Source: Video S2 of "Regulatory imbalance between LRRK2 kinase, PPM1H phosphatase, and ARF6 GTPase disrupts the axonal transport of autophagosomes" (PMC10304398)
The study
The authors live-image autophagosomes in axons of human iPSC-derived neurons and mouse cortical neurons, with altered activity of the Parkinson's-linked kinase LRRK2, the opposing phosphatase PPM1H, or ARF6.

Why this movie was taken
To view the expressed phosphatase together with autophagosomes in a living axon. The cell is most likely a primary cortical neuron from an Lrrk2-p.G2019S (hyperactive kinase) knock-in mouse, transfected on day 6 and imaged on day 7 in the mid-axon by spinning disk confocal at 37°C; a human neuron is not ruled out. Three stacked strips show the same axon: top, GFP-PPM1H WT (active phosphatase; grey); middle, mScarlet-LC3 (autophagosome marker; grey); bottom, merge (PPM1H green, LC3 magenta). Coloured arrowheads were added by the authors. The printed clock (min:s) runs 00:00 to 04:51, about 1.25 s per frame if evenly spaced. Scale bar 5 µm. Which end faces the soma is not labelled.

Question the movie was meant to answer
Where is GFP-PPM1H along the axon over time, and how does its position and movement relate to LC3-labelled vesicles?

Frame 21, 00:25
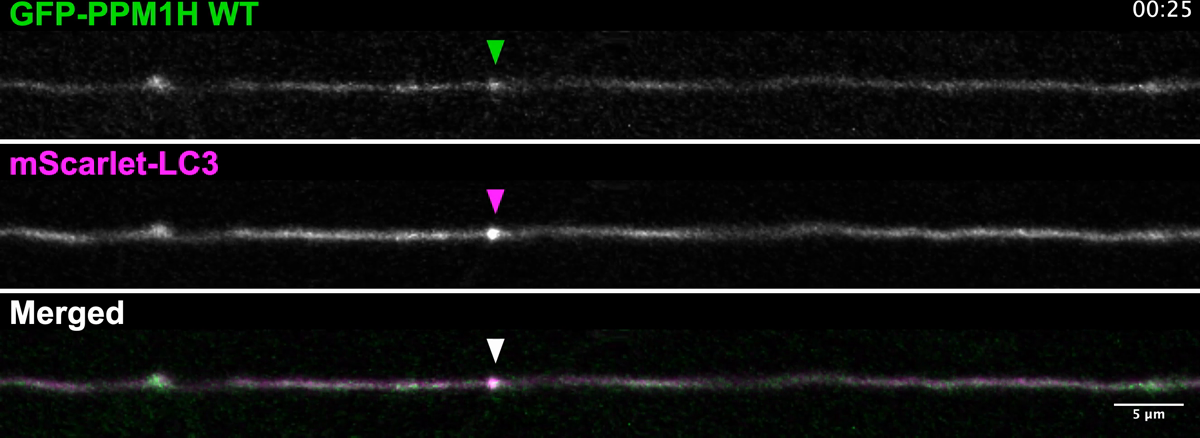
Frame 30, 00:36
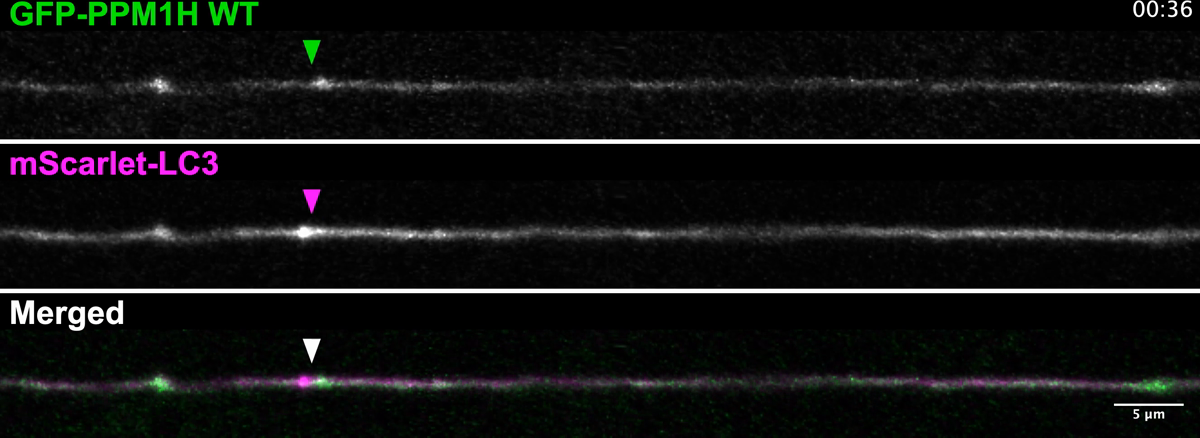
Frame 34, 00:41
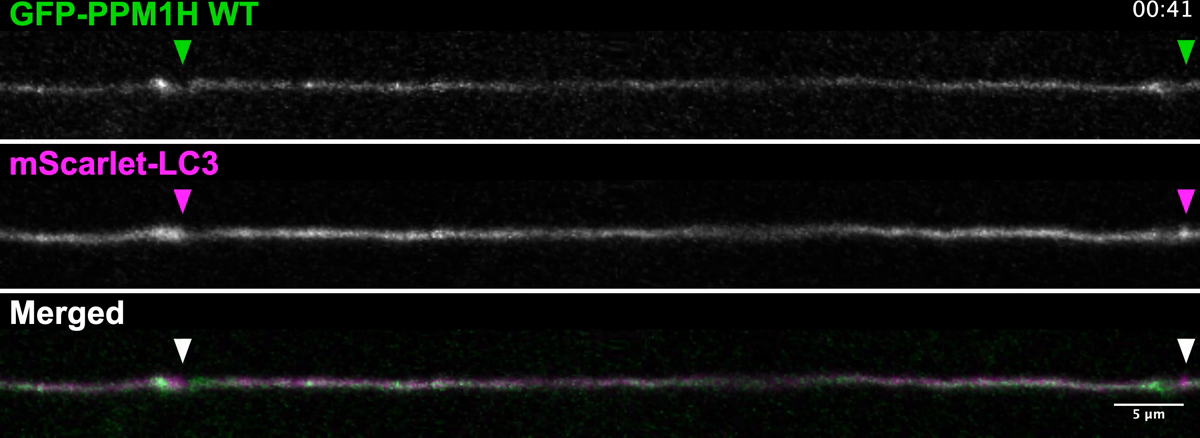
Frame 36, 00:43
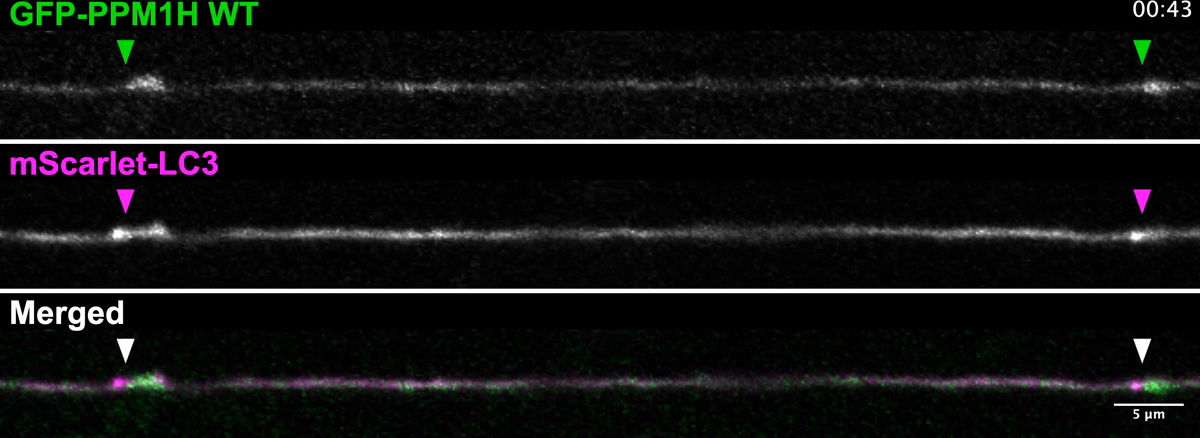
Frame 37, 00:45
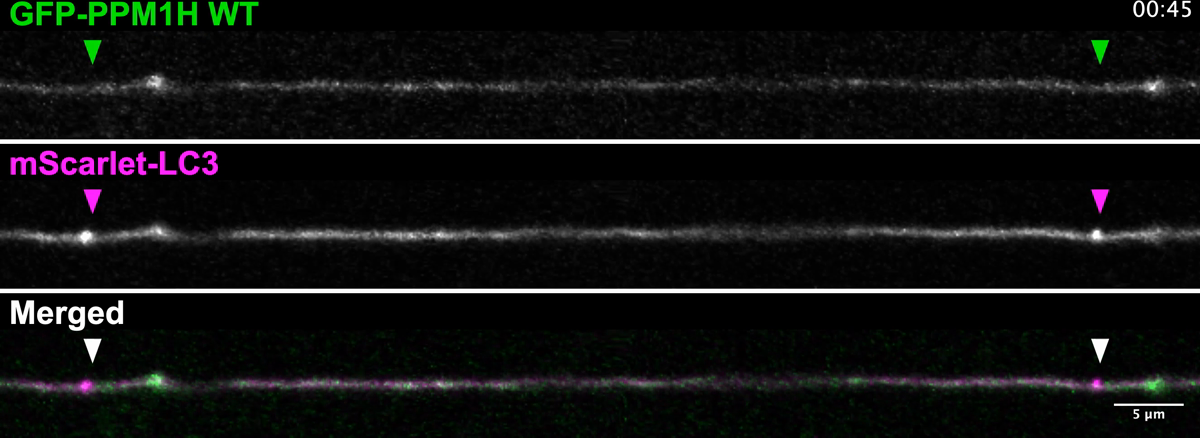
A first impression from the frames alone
The place where all three vesicles hesitated later becomes a bend in the axon. Seen: the first, second and third autophagosomes slow or stop within about 0.7 µm of one place (00:22-00:26, 01:02-01:03, 03:03). The shaft is nearly straight there early on. From roughly frames 165-180 to 214 it shows a distinct dip at what looks like the same position, within about 1 µm on the contact sheets. The notes do not connect these two facts. Inference: one hidden structure may both slow cargo and act as a mechanical weak or fixed point. Candidates are a microtubule end or gap, a stationary mitochondrion, an adhesion or a crossing neurite. With three vesicles, coincidence is possible.

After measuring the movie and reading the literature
Shared slow spot, but no special bend
In one axon, one of three autophagosomes stopped and two briefly slowed at the same spot, but the later dip there was only one ripple among about eleven, and a still figure of what is probably the same axon shows it was already curved.

What went against the finding comes first. The shared slowing is not robustly beyond chance, bend size does not predict vesicle speed, and the movie carries no marker that could identify a cause.

Autophagosomes moved through this G2019S mouse cortical axon at mean speeds of 1.2-2.1 µm/s. The first reader noticed that all three hesitated at one place, that the axon later dipped there, and proposed one structure behind both.

The hesitation is visible but unequal. One of three vesicles truly paused (x=492-496, frames 19-22, about five seconds). The other two each made one short step there, 499 to 491 and 498 to 489. Drift is at most 3 pixels. Randomisation gives p from 0.01, in a range picked afterwards, to 0.31, depending on range and statistic. The third vesicle's real pause was elsewhere, at x=275-304.

The dip is real in both channels, but not special. It reached 2.9 pixels by frames 67-90, before the third vesicle arrived, peaked at 6 (0.44 µm) in frames 181-195, and fell back to 3. Its late apex is 0.9-1.6 µm from the pause. With about eleven ripples, 34-53% of positions would lie that close to one. Step by step, bend size and speed were not significantly related in any of the three vesicles.

The source paper's Figure S3C adds a caution. It shows a vesicle in a curved axon whose positions roughly match the first vesicle at four of four time points, with intervals off by up to 3 µm but total travel agreeing (about 51 and 50 µm). PPM1H and LC3 are also offset, or overlap, at the same times. If this is the same axon, as is likely, the movie strip was digitally straightened and the shaft was not straight early. A second line of evidence, the tilt of background noise grain, failed its control: simulated straightening gave no clear tilt-angle relation. I have withdrawn it.

Shared pause sites are known for synaptic vesicle precursors at microtubule ends, and a review reports that mitochondria slow other cargos. Three strips from other movies gave no significant shared site, with two vesicles each.

What stands is narrow: one pause and two brief slowings at one spot in one axon, and a nearby fluctuating dip that needs no common cause. Whether an organelle, a microtubule end, curvature or chance produced the slowing is untested. Raw, unstraightened images with microtubule and mitochondrial markers would be needed.

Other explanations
(a) One hidden structure slows cargo and is a mechanical weak or fixed point (first reader): about 7%. For: both within 1.6 µm. Against: 34-53% chance of that proximity; dip already 2.9 px before V3 arrives, later relaxes; no marker.
Causes of the slowing alone, all untested:
(b) Stationary organelle, swelling or microtubule end: about 45%. For: fixed site, static signal peak. Against: two of three slowings last one frame; no marker.
(c) Coincidence of ordinary pauses: about 40%. For: p up to 0.31, and no significant shared site in 3 of 3 other strips. Against: three within 1 µm.
(d) Existing curvature: about 10%. For: V1 slows in the probable trough; V3 pauses at x about 288 after a bend forms there. Against: a check negative; V1 passed both steps with bend over 3 px without slowing.
(e) Tracking artefact: about 5%. Raw frames and background subtraction argue against it.

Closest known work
Nearest opened: PMC7873188 (passages). C. elegans synaptic vesicle precursors repeatedly pause or traverse at fixed axonal positions, identified as microtubule ends. Same: position-specific pauses with some vesicles passing. Differs: cargo, animal, and at least 10 traverses and 5 pauses per site against 3 vesicles here.
PMC6823667 (opened, passages): review stating that mitochondria slow or stall other cargos, citing Che et al. 2016. That paper, PMC4695265, could not be opened.
PMC11544082: abstract only; node of Ranvier alters transport.
Left as new: only the instance, one site with autophagosomes in one G2019S mouse cortical axon. No paper linking a pause site to a later bend was found (title and abstract search only).

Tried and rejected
Axial drift: at most 3 px over x=300-700. Frozen frames: none seen. Tracker pulled by a static spot: background subtraction and eye check. One-channel bend: GFP agrees. Noise tilt as proof of straightening: withdrawn, simulation gave no usable calibration. Curvature slowing cargo in general: no significant relation. Shared sites in other strips: none significant, low power.

